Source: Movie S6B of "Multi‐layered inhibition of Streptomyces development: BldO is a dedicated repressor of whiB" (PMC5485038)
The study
The authors study regulators of the switch from vegetative growth to sporulation in the filamentous bacterium Streptomyces venezuelae, using mutants, overexpression strains and time-lapse imaging. WhiB is a transcription factor already known to be needed for sporulation septation.

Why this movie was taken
To follow a wild-type background strain that expresses whiB constitutively from the ermE* promoter, for comparison with other strains. It also carries FtsZ-YPet (yellow), expressed from the native ftsZ promoter. FtsZ is a cell division protein: scattered rings mark vegetative cross-walls and ladders of rings mark sporulation septa. Spores were loaded into a microfluidic plate at 30 °C with flowing DNB medium and left for 2 h before imaging. Single fluorescence panel, 100x objective, 350 ms exposure. The printed clock (hours:minutes since the first image) runs from 00:00 to 19:00. The frame count fits one image every 20 min, as in the methods, although the legend says hourly for the first 8 h. No scale bar is visible.

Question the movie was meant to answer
When whiB is expressed constitutively, how do the hyphae grow, and when, where and in what pattern does FtsZ appear?

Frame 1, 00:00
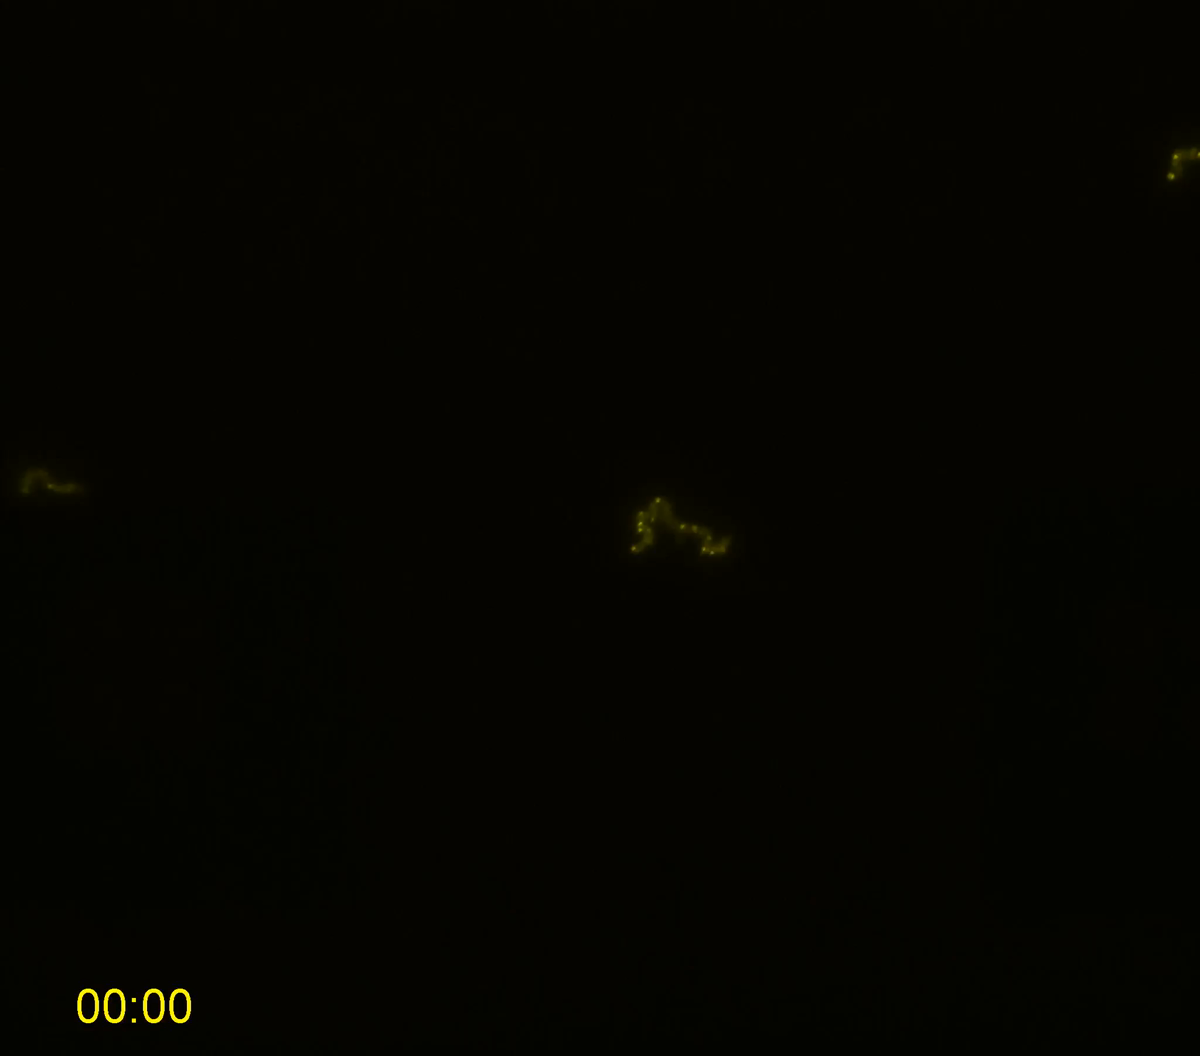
Streptomyces venezuelae grows as a multinucleoid filament that extends at its tips and branches, so growth does not depend on cell division. In this genus, FtsZ serves two septation programmes: occasional rings build cross-walls that leave vegetative compartments attached, whereas near-synchronous ladders of rings divide sporulating hyphae into spores. WhiB, known to act with WhiA, is needed for the second programme and is normally under developmental control. Here the ermE* promoter supplies whiB from the start, which tests whether its timing limits the switch. Because FtsZ-YPet is expressed from the native ftsZ promoter, its brightness reflects FtsZ abundance and its pattern shows where FtsZ assembles.

Germination is just beginning after the 2 h before imaging. The three kinked shapes look like short filaments in FtsZ-YPet, but the transmitted-light version of this movie shows that they are clumps of swollen spores still joined end to end; in the central clump, which holds about a dozen, a few spores already have stubby germ tubes. All contain FtsZ-YPet at low levels. The small FtsZ foci along the central clump are therefore spread over several separate cells. They could be short, mobile polymers, early rings or FtsZ carried over from the last sporulation, and one time point cannot separate these. They do not establish sporulation septation.

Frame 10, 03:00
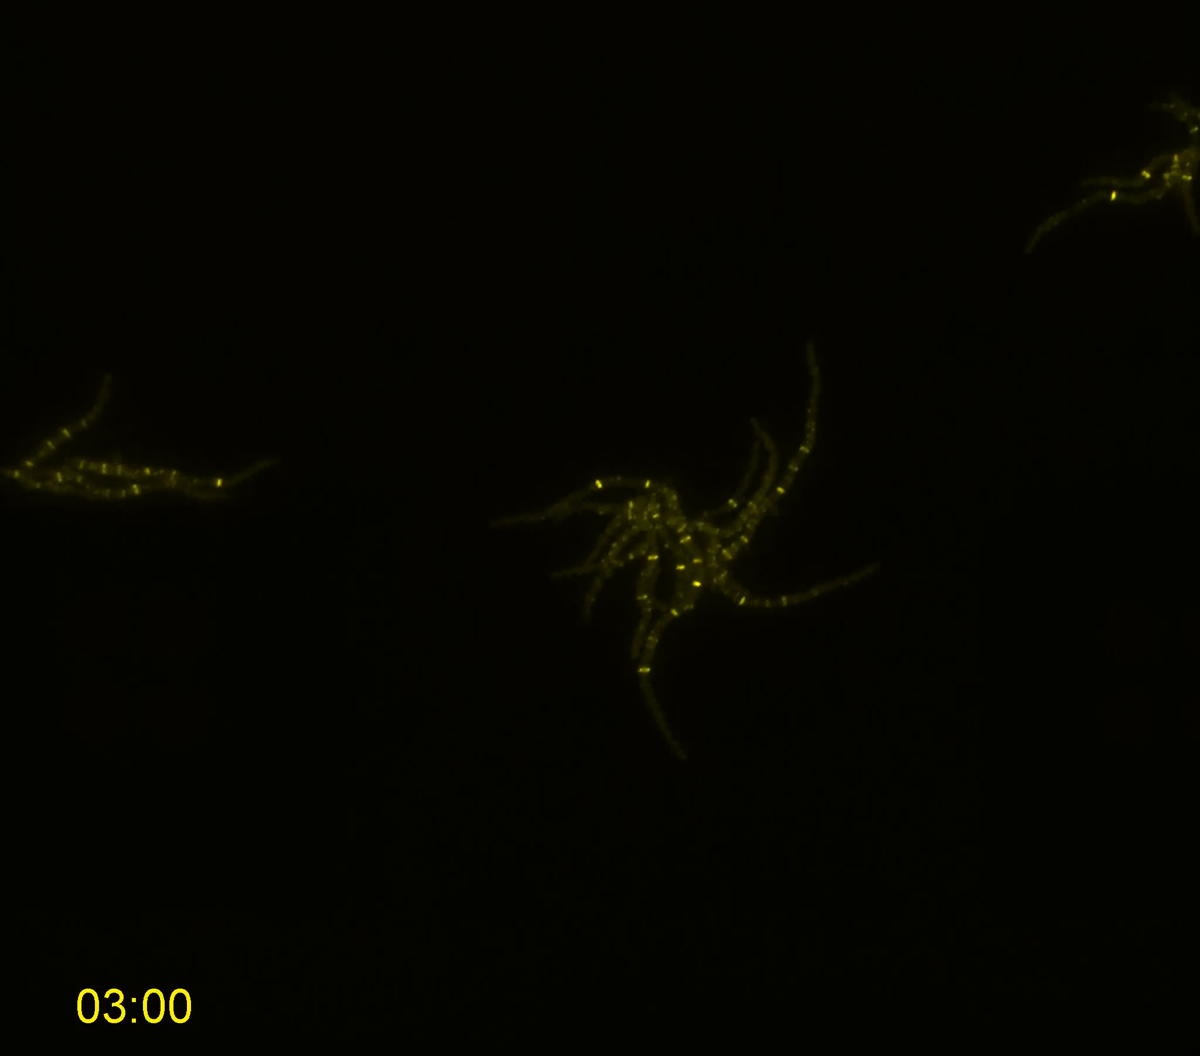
The germlings are in vigorous vegetative growth despite constitutive whiB. The spores of the central clump each push out germ tubes within the first hour, and these lengthen and branch, so the small mycelium of radiating hyphae is a composite of several spores rather than one branched germling; its two neighbours have also lengthened and branched. Each new tube or branch adds a growing tip, so total hyphal length climbs faster with time. In this genus, DivIVA-based complexes direct wall synthesis at the tips, though they are not labelled here.

FtsZ is now clearly assembled as bright transverse bands, probably rings seen edge-on, alongside smaller foci. The first clear bands appear by about 01:20. They lie mainly in older hyphal segments and are unevenly spaced, while the newest tips hold mostly diffuse FtsZ. On the lower hypha, a band that was faint at 02:40 brightens roughly in place by 03:00 as the tip extends beyond it, as expected for a ring anchored in non-growing wall, while brighter bands nearer the centre fade.

This best fits vegetative cross-wall formation, although the septa themselves are not visible. No synchronous ladders fill whole hyphae, so early WhiB has not by itself triggered sporulation septation so far. The parent strain in the same study also forms scattered bands soon after germinating, so these bands are not a WhiB effect in themselves.

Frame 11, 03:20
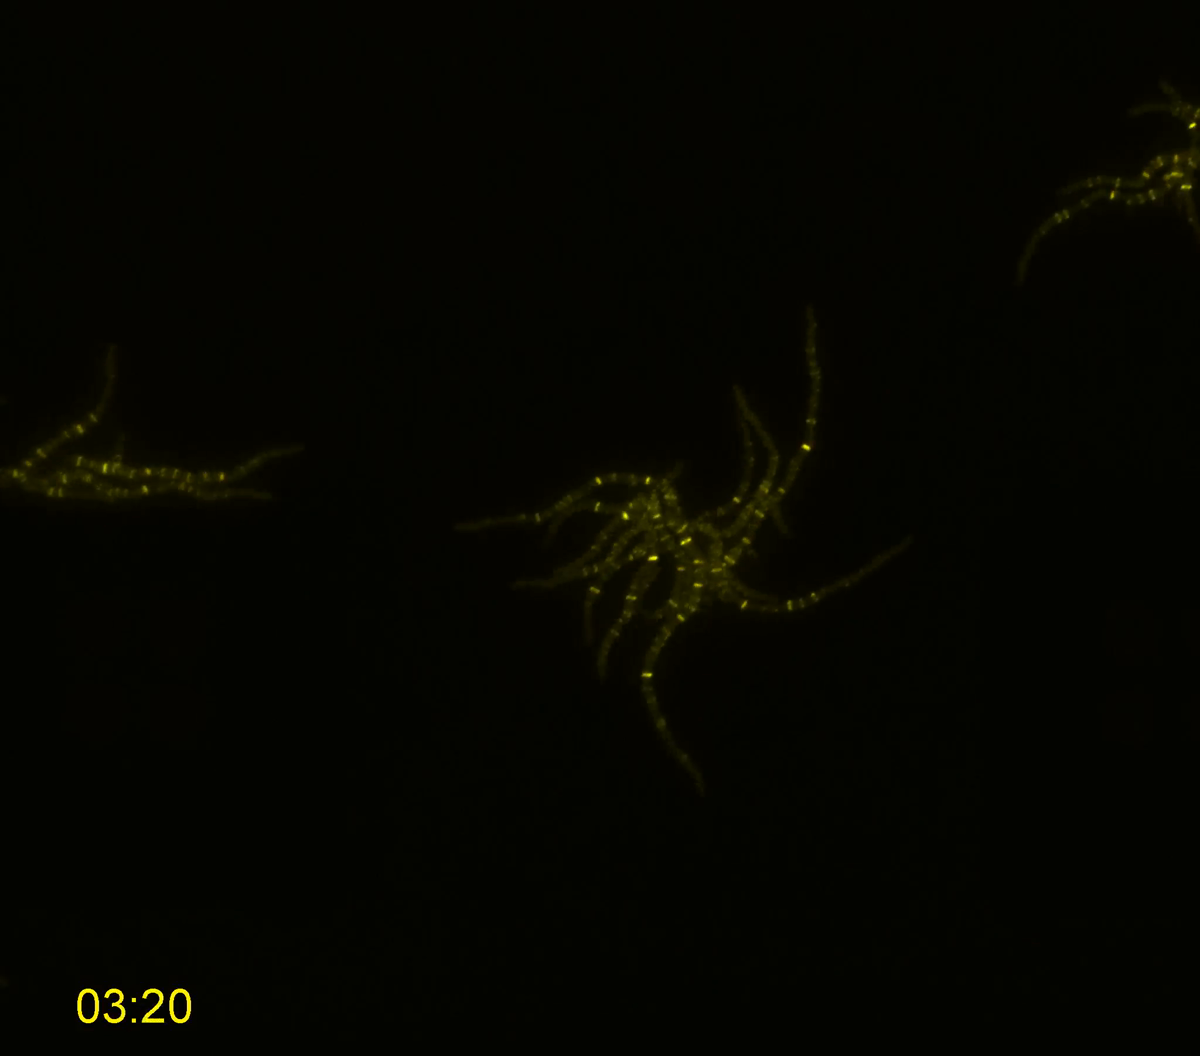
The mycelium is still growing vegetatively, and FtsZ assembly follows its advancing tips at a distance. The long outer hyphae have extended and short new side branches have emerged, including one on the upper hypha behind its tip. On the lower hypha, the bright band is still in place, strengthening the case for an anchored ring. The segment beyond it, nearly uniform at 03:00, now contains faint bands and foci, so new FtsZ assemblies form as wall laid down at the tip becomes older.

Individual bands also change intensity independently. On the upper hypha, a band that was moderate at 03:00 has brightened sharply in place while its neighbour nearer the centre has dimmed. This suggests that rings recruit FtsZ and later lose it on their own schedules, perhaps as a cross-wall closes, although small focus changes could contribute and septa are not visible.

Such scattered, asynchronous assembly fits vegetative cross-walls; constitutive WhiB has still not produced sporulation ladders.

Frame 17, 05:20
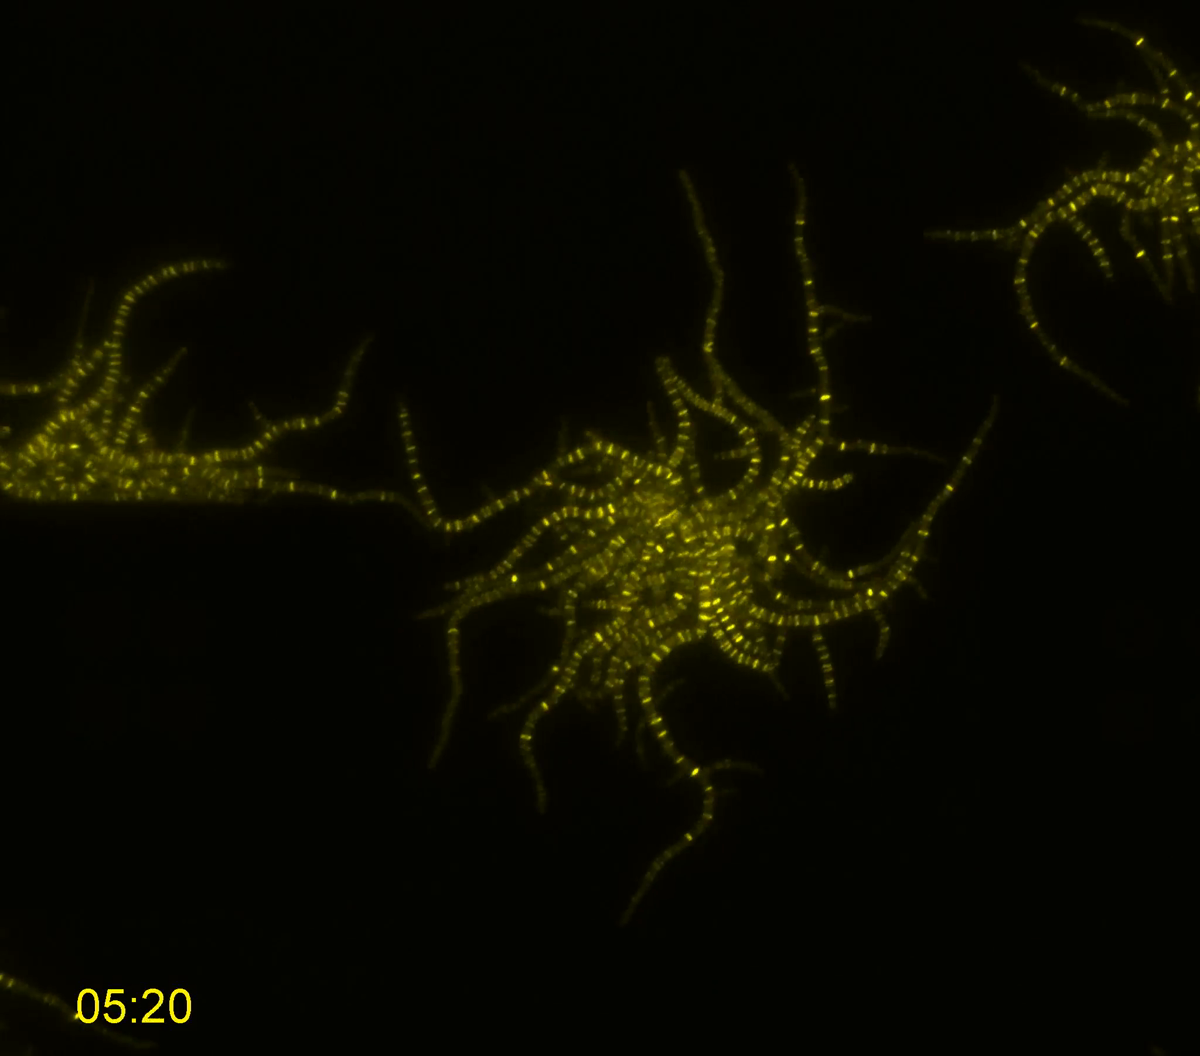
The mycelium appears to be switching from vegetative growth to sporulation. At first hyphae still lengthen and branch with scattered rings, but from about 04:40 closely spaced FtsZ bands line up along hyphae at the colony's lower edge. By 05:20 regular ladders run through many hyphae of the central and neighbouring colonies, the pattern of sporulation septation.

FtsZ-YPet also brightens in well-separated hyphae, so overlap alone cannot explain the rise. WhiA and WhiB together are known to activate *ftsZ* at the onset of sporulation (PMC4850268), so constitutive WhiB is probably helping to build this pool.

The leading tips still advance, but three of the four have slowed to under half their 03:20 rate; the sparsely banded upper hypha has slowed less, to about 60%. This is consistent with growth winding down as division begins. Conversion is uneven: outermost segments and young side branches keep sparser, fainter bands.

Septa and spores are not visible, so completed division is unproven. The onset looks early: ladders appear about five hours after germ tubes emerge, whereas in the parent strain's movie the first ones appear about nine hours after germ tubes, among much longer hyphae. These are single fields, so this supports an effect of early WhiB without proving it.

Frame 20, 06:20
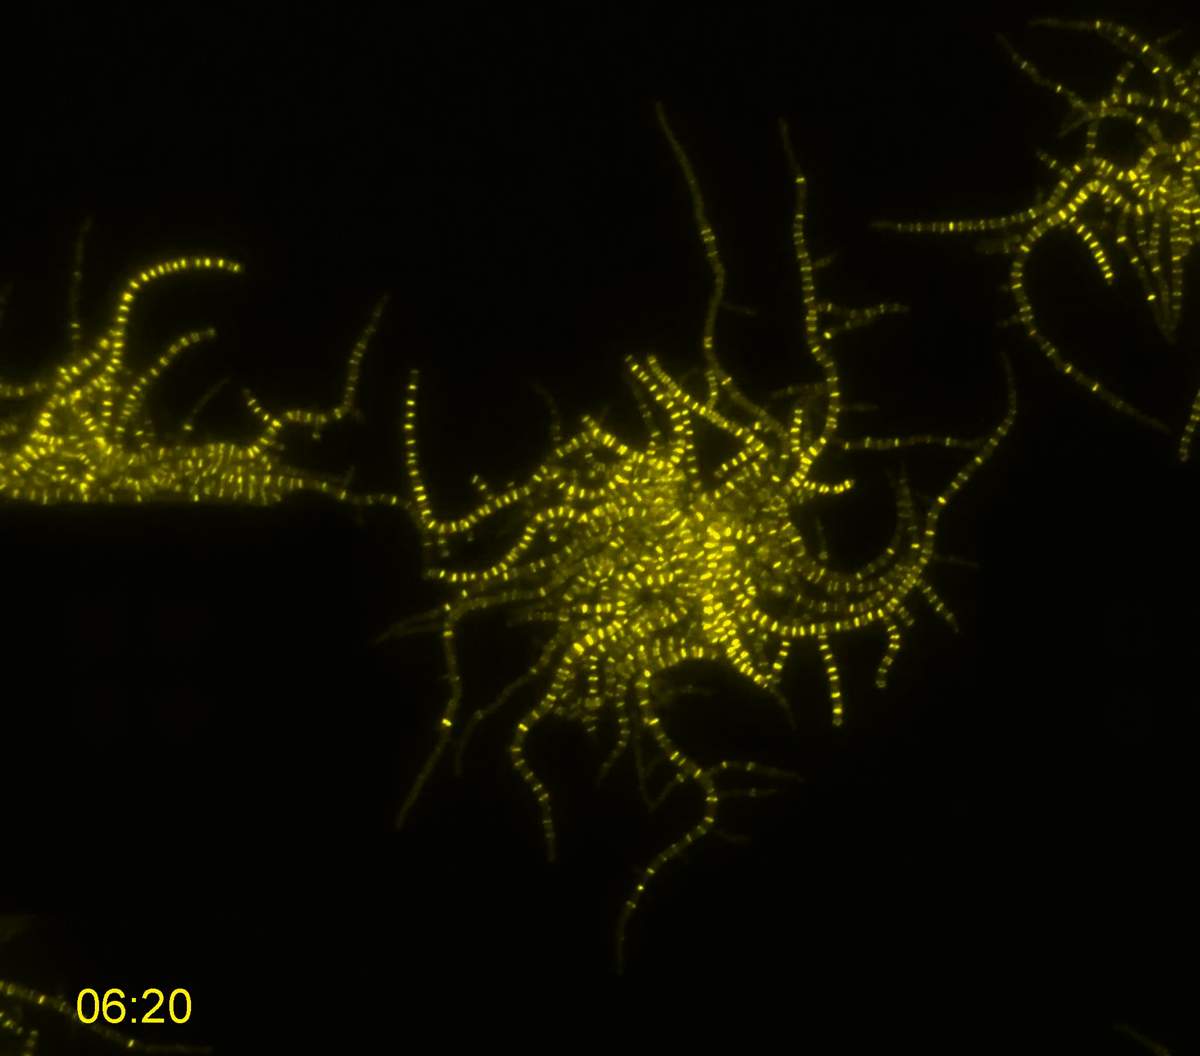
The colonies are moving further into sporulation septation, and hyphae differ in whether they have committed. In the left arm of the central mycelium, its short lower branches and the neighbouring colony's curved hypha, uneven FtsZ bands become bright, regular ladders reaching almost to the tip. Bands strengthen largely in place while gaps between them stay dim, suggesting that FtsZ is being concentrated into rings. Elsewhere, SepF and dynamin-like proteins stabilise such rings; they probably do so here.

These laddered hyphae have almost stopped extending, whereas long outer hyphae with sparser or fainter bands keep growing, and some side branches lengthen. This refines the earlier account of slowing: growth arrest appears to be local and tied to ladder assembly. Since *whiB* is expressed constitutively, other developmental cues or hyphal age probably set which hyphae convert first.

On the lower hypha, prominent isolated bands fade as more numerous weaker ones appear, consistent with ring turnover. The main ladders persist, and no spores are visible.

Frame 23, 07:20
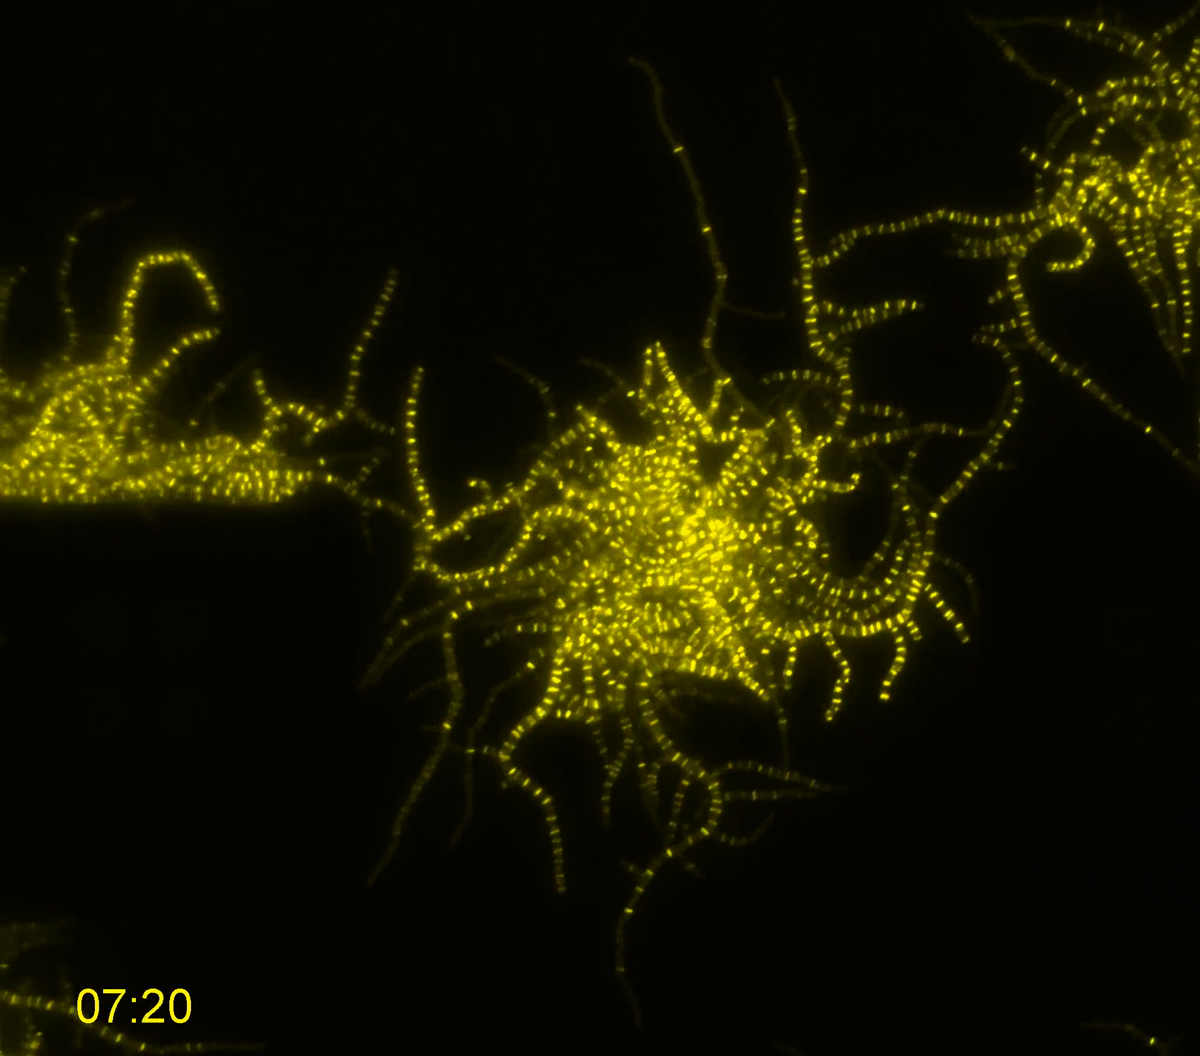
Sporulation septation is spreading into younger parts of the mycelium, while a minority of hyphae remain vegetative. Side branches of the upper right hypha, and others along the colony's right flank, turn from faint and sparse to regularly laddered within the hour, as if late-formed branches convert after their parents. Established ladders persist, so these rings are far from transient.

The two long upper hyphae show that commitment is decided per hypha. One carries a ladder along most of its length, while its neighbour loses most weak bands, keeps a few isolated bright ones resembling cross-wall rings, and keeps extending. Both carry constitutive *whiB*, so WhiB expression alone does not seem sufficient for conversion. Growth arrest is also less strict than I suggested: a banded lower hypha still advances modestly.

Between 07:00 and 07:20, laddered hyphae in both neighbouring colonies bend sharply. Ingrowing septa could create hinges, but flow or crowding could also bend them; neither completed septa nor spores are visible.

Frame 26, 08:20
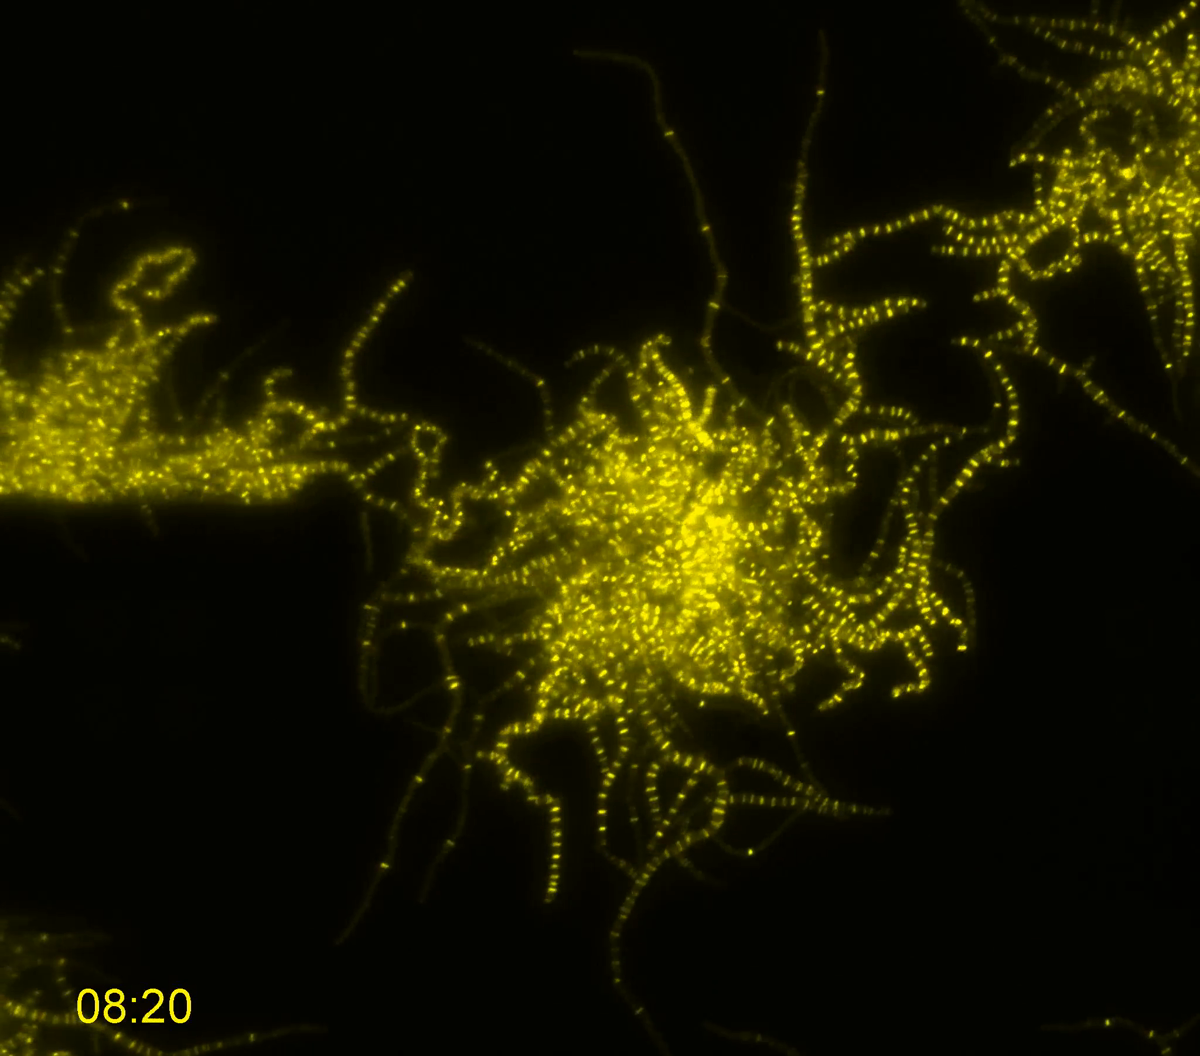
The hyphae that laddered first are now changing mechanically, probably because their septa are maturing. The left arm's upright branch, straight at 07:20, hooks abruptly by 07:40 and is folded back on itself by 08:00. The neighbouring colony's curved hypha coils into a loop, and short branches on the lower right flank become zigzags. These hyphae were among the first to ladder, about two hours earlier, while sparsely banded hyphae stay mostly smooth. That favours my hinge idea over flow alone, and the transmitted-light version of this field supports it: the neighbour's loop is a chain of rounded, spore-sized beads by 08:00 to 08:20. Some laddered hyphae remain straight, and crowding could contribute. Bands in several folded hyphae now look like compact spots rather than wide bars, as constricting rings would, but tilt or focus could also produce this.

Conversion continues behind growing tips. The lower hypha loses its isolated bright bands and gains a closely spaced ladder while its tip advances, and nearby branches strengthen theirs. The sparse upper hypha still extends, as does the distal end of its laddered neighbour, so growth arrest is regional within a hypha rather than hypha-wide, refining my view of per-hypha commitment. No spores are seen to separate.

